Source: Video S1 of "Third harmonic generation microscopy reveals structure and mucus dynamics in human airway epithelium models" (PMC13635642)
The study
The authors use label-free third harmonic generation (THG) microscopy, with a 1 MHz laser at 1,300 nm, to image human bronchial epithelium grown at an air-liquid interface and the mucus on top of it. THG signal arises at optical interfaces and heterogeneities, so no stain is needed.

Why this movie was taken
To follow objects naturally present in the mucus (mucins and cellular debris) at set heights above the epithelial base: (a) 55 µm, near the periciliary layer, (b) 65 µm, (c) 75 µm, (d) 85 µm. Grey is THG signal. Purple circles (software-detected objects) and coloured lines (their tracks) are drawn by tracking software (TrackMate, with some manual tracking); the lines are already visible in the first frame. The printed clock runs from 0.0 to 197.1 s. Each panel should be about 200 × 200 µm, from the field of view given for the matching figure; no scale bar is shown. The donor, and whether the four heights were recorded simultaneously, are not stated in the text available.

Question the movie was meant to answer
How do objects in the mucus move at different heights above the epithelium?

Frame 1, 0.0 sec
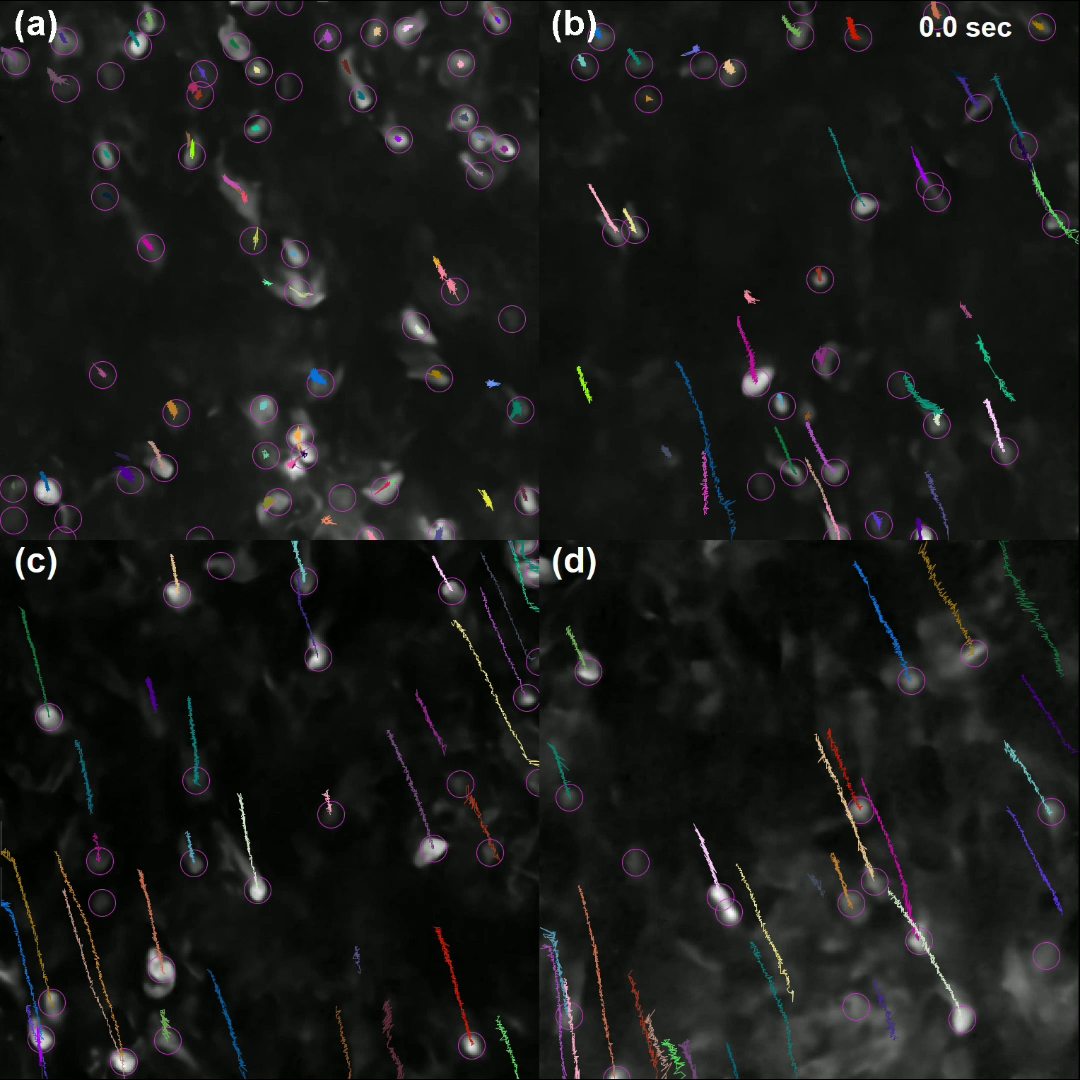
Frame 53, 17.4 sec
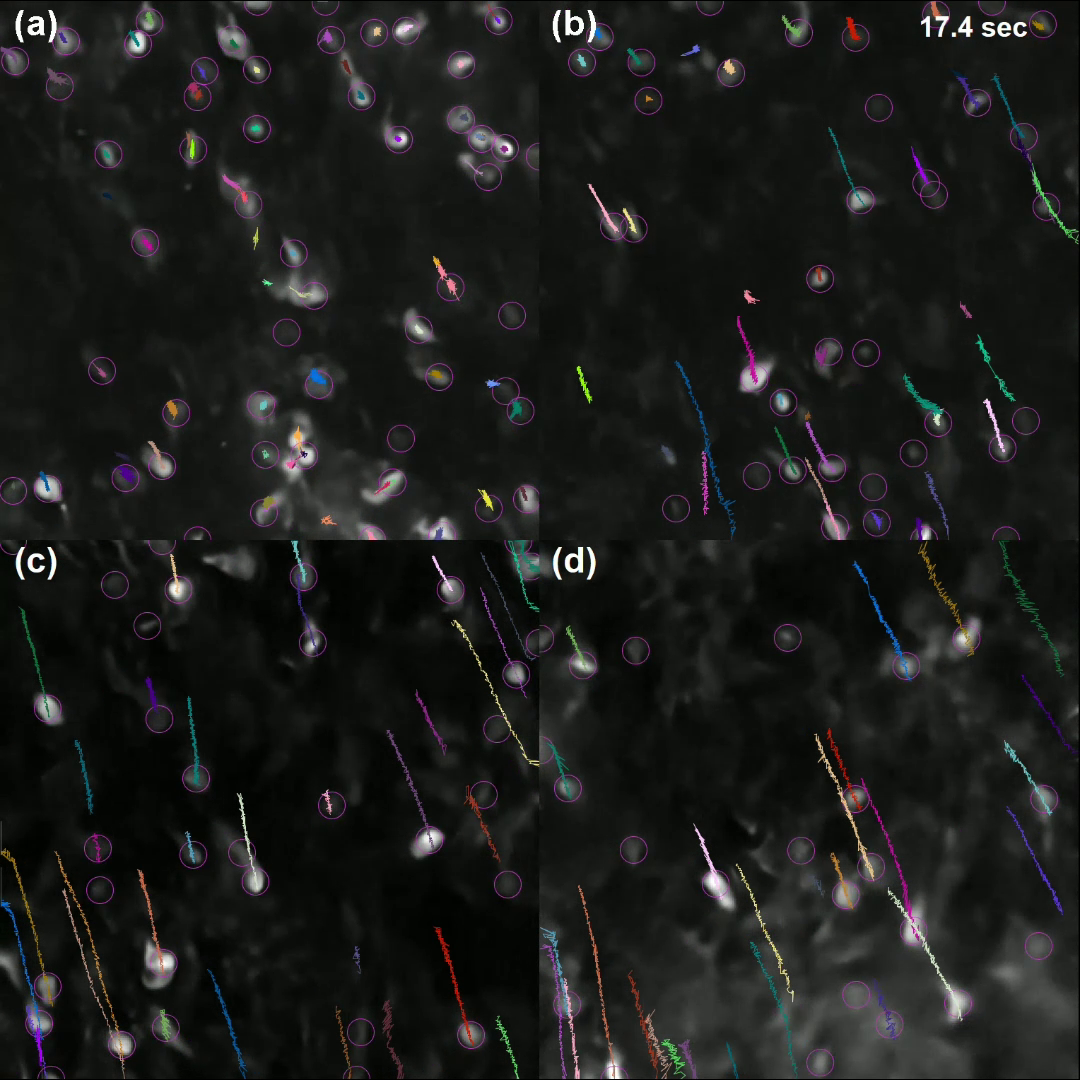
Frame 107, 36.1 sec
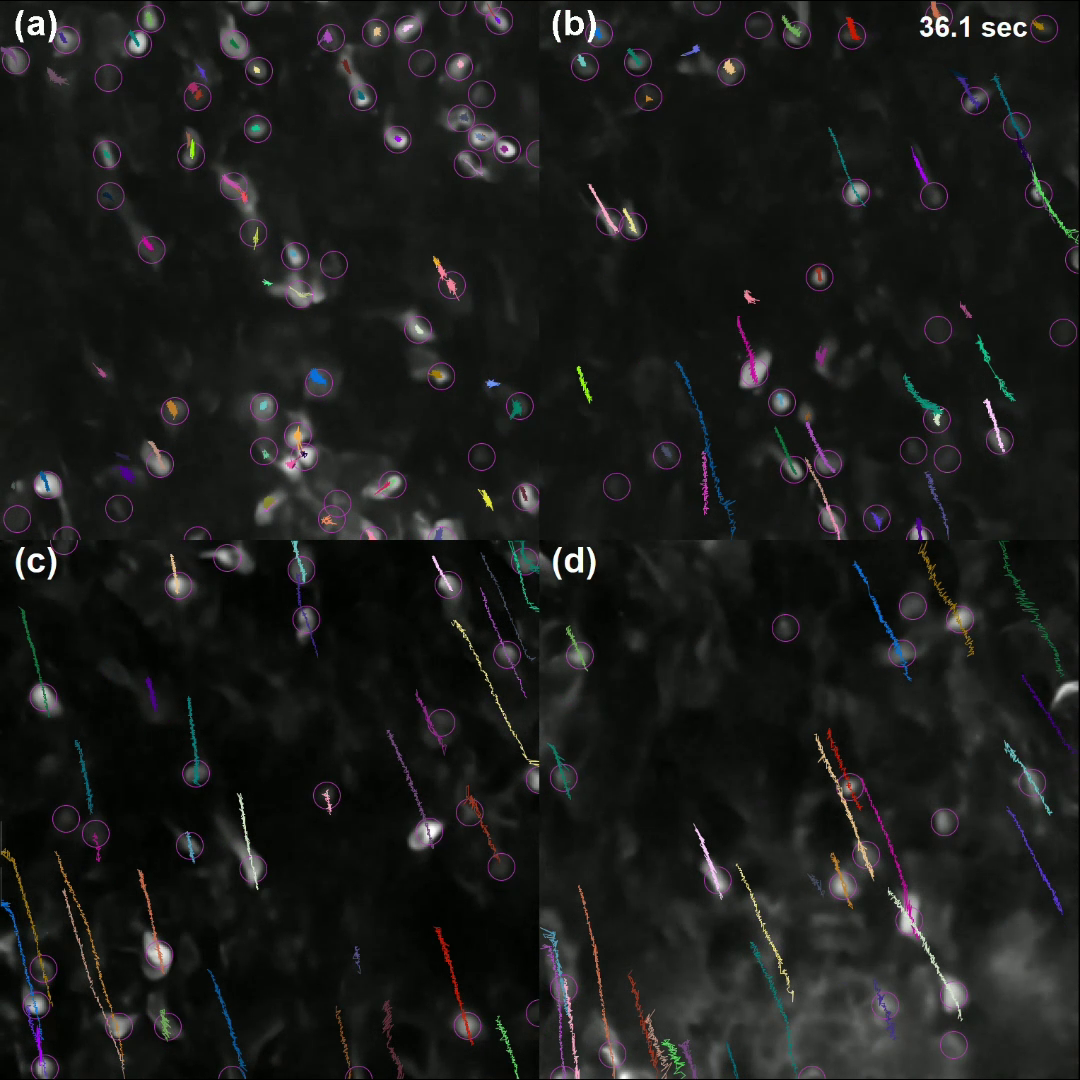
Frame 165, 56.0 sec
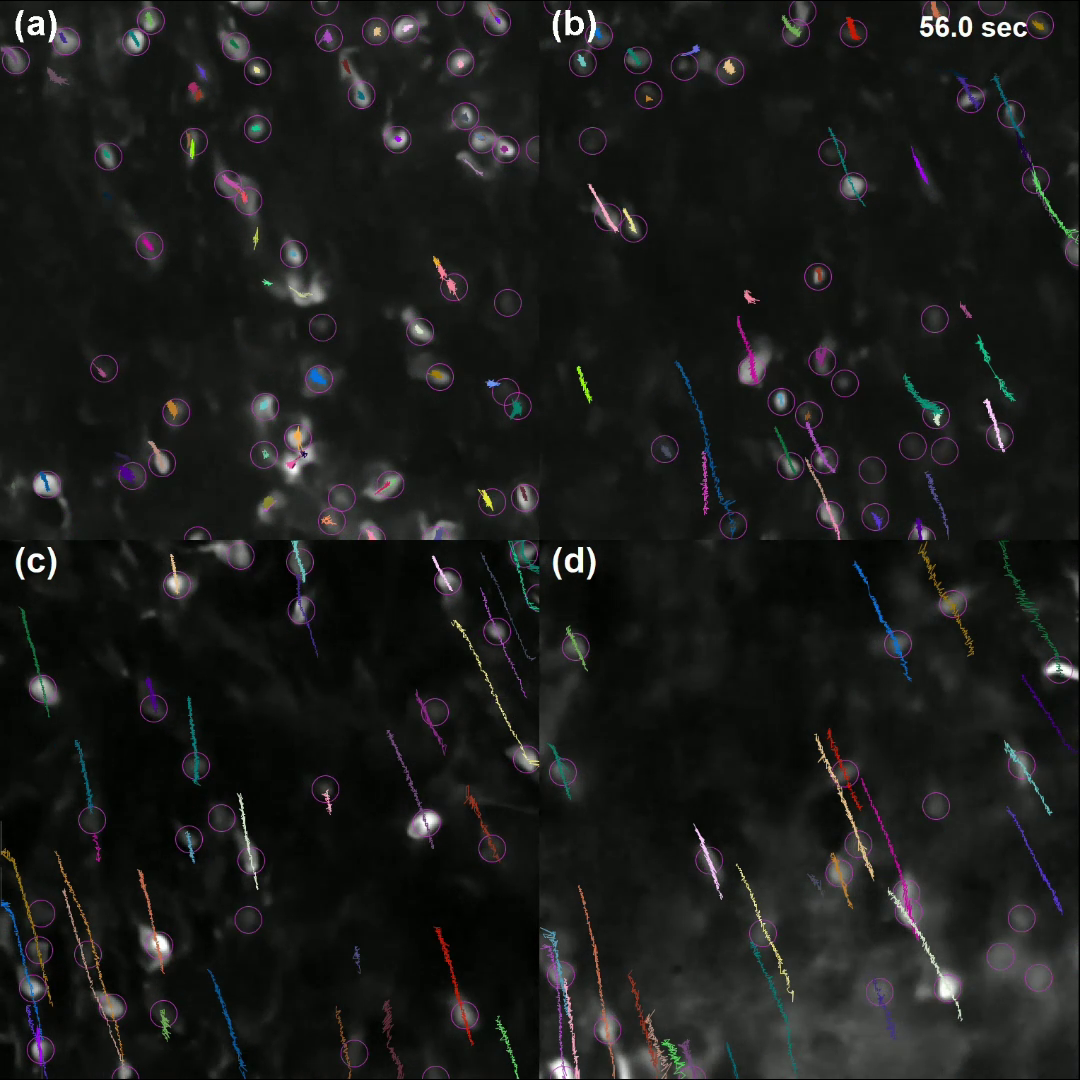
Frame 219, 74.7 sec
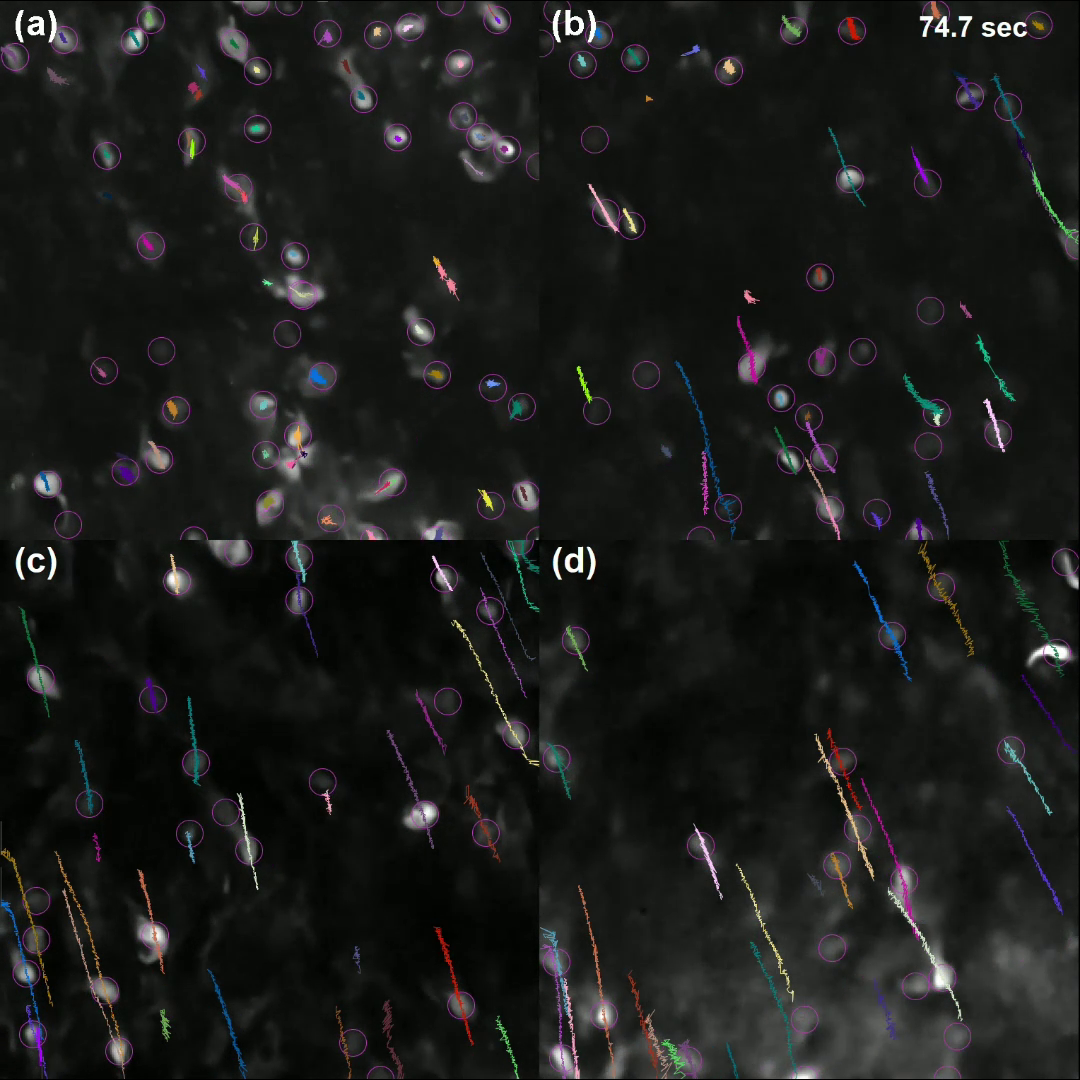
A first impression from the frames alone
Mucus is still gaining speed at the highest plane, a profile that argues against simple local ciliary drive. Frames: most bodies hardly move at 55 µm, and typical speeds rise to about 0.01-0.13 µm/s at 65, 0.12-0.19 at 75 and 0.2-0.3 at 85, at the assumed scale. No plateau is visible by 85 µm. The mean shear over about 25-30 µm is near 0.01 per s, or roughly two strain units in 197 s. Established: a layer pushed only from below, with a stress-free top, should approach plug flow away from the cilia. Inference: lasting shear with the base held and the top fastest suggests stress from above, a body force (tilt, drainage), a lateral pressure gradient, or gel dragged by a current driven elsewhere in the culture. The notes left the drive open; the profile may help discriminate. Patchy speeds within each plane and unknown simultaneity weaken it.

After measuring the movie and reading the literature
Mucus shears above near-still debris; drive unresolved
In one lab-grown human airway culture, debris next to the cells barely moves while mucus 20-30 micrometres higher slides past, but the movies do not settle whether speed is still rising near the top, and no test was made of what drives it.

Three tests the claim needs could not be made: speed up to the air surface, local ciliary beat at this site, and a cilia-off or tilt control. So neither 'no plateau' nor any motor is established.

Mucus is expected to ride above beating cilia as a nearly solid sheet. The first reader saw it move faster with height up to 85 µm and argued that simple local pushing could not do this.

The main rise is real in this one field. Median track speeds are 0.012, 0.037, 0.174 and 0.224 µm/s at 55, 65, 75 and 85 µm (116, 76, 92 and 76 tracks). Without tracking, 30-34 of 35 paired tiles are faster at 65 than 55 µm, and 33-35 of 35 at 75 than 65 µm. Direction is shared and speeds are steady.

The last step is weak. Tracks gain 0.05 µm/s from 75 to 85 µm, but only 17-23 of 35 tiles rise, and every interval includes no change, though tiles are biased towards zero. The planes were very probably recorded in sequence.

The paper's side view of the same region takes a volume every 71 s but shows only sideways motion. At one-frame lag speed rises from 0.006 µm/s at 55 µm to 0.039 at 76 µm and is flat to 82 µm. At two-frame lag it keeps rising, 0.025 to 0.050 µm/s, and in the main movie the sideways component rises from 0.040 to 0.071 between 75 and 85 µm. These disagree, so a plateau is undecided. The air surface lies near 98 µm if the image base is zero; nothing is readable above 85 µm. Other side views split: one flattens, one rises gently.

A uniform layer pushed from below and free above should not shear steadily (established mechanics), so shear at 65-75 µm needs explaining. The likeliest account, at about 45%, is that bodies near the base are held while a cohesive sheet is towed from outside the field. One clump stays put for 40 minutes beside moving bodies; attachment and remote towing are inferred. Attached debris mixed with free tracers, or stress from above, remain open. The surface rises about 10 µm in 40 minutes on the readable side, so accumulation or drainage is not excluded.

The paper itself reports the gradient and credits a denser upper gel. Nearest other opened work models sheared culture mucus on a driven base (PMC4975472). What is left is a reasonable, untested mechanical objection. Figure 3 and one OCT paper could not be opened.

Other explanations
1. Tracer mixture: cells or debris attached near the base are not fluid tracers, so part of the gradient is the falling share of attached bodies. For: 65 µm speeds run from 0.008 (10th percentile) to 0.16 (90th). Against: most of the population shifts at 75 and 85 µm. About 20% as main cause; a likely contributor anyway.
2. Stress from above, tilt, drainage or a thickness-driven pressure gradient. For: surface rise of about 10 µm in 40 min; sideways speed still rising at 75-85 µm in Video S1 and in S2 at two-frame lag. Against: track medians gain less from 75 to 85 than from 65 to 75 µm. No tilt, covering or cilia-off control. About 20%.
3. Local ciliary drive better transmitted by a denser upper gel (the paper's account). Against: a passive layer cannot steadily outrun the layer that pushes it unless lower bodies are held or contact is elsewhere. About 10% alone.
4. Planes recorded at different times. Against: S2 takes one volume per 71 s and shows the same rise up to 76 µm. Under 5% for the main rise; a serious concern for the 75 to 85 µm step.
5. Tracking, overlay or drift artefact. Against: tiles and tracks agree on the rise up to 75 µm; inter-frame jitter is about 0.2 px. Under 3% for the main rise.

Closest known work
NEAREST OPENED: PMC13635642 (source). Same gradient reported in the same data. What is left as new: per-height medians, the weaker 75-85 µm step, and the untested stress argument.
PMC4975472 (opened): model of viscoelastic mucus in bronchial cultures with a driven base and free surface; azimuthal velocity varies linearly across the layer. Differs: base drives, faster, thinner. Its text compares this with measured data, but Fig 2B is captioned as speed against distance from the rotation centre, so I do not count it as a measured height profile.
PMC5510810 (opened, passages): parabolic profile above a moving ciliated edge under stagnant fluid; base fastest, opposite sign.
PMC5845650 (opened, passages): simulated tracers just above the mucus-PCL interface undergo constant shearing.
PMC3553101 (opened, passages): micro-OCT; no height profile in passages read.
Abstract only: PMC5596833 (MUC5AC anchoring slows mucus bundles), PMC5799192 (mucus swirls), PMC13178651 (cilia-independent airflow transport).
PMC3447542 (OCT mucus flow) could not be opened, so a prior measured depth profile is not excluded.

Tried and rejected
Jitter and cross-plane image correlation as a simultaneity test: uninformative. Brightness fluctuations correlate weakly between panels (r 0.20-0.37); cause not pursued. First tile-correlation and S2 bootstrap runs returned nothing; lighter versions are checks. Surface-following speed in S2: no usable value. S2 above 85 µm: peaks barely reach the shuffled-frame null. My earlier statement that S2 'fits a levelling-off' was too strong: the two-frame lag and Video S1's sideways component go the other way. mmc8 and mmc5 side views: sideways component only, no absolute height; mmc8 has rows whose CI touches zero.

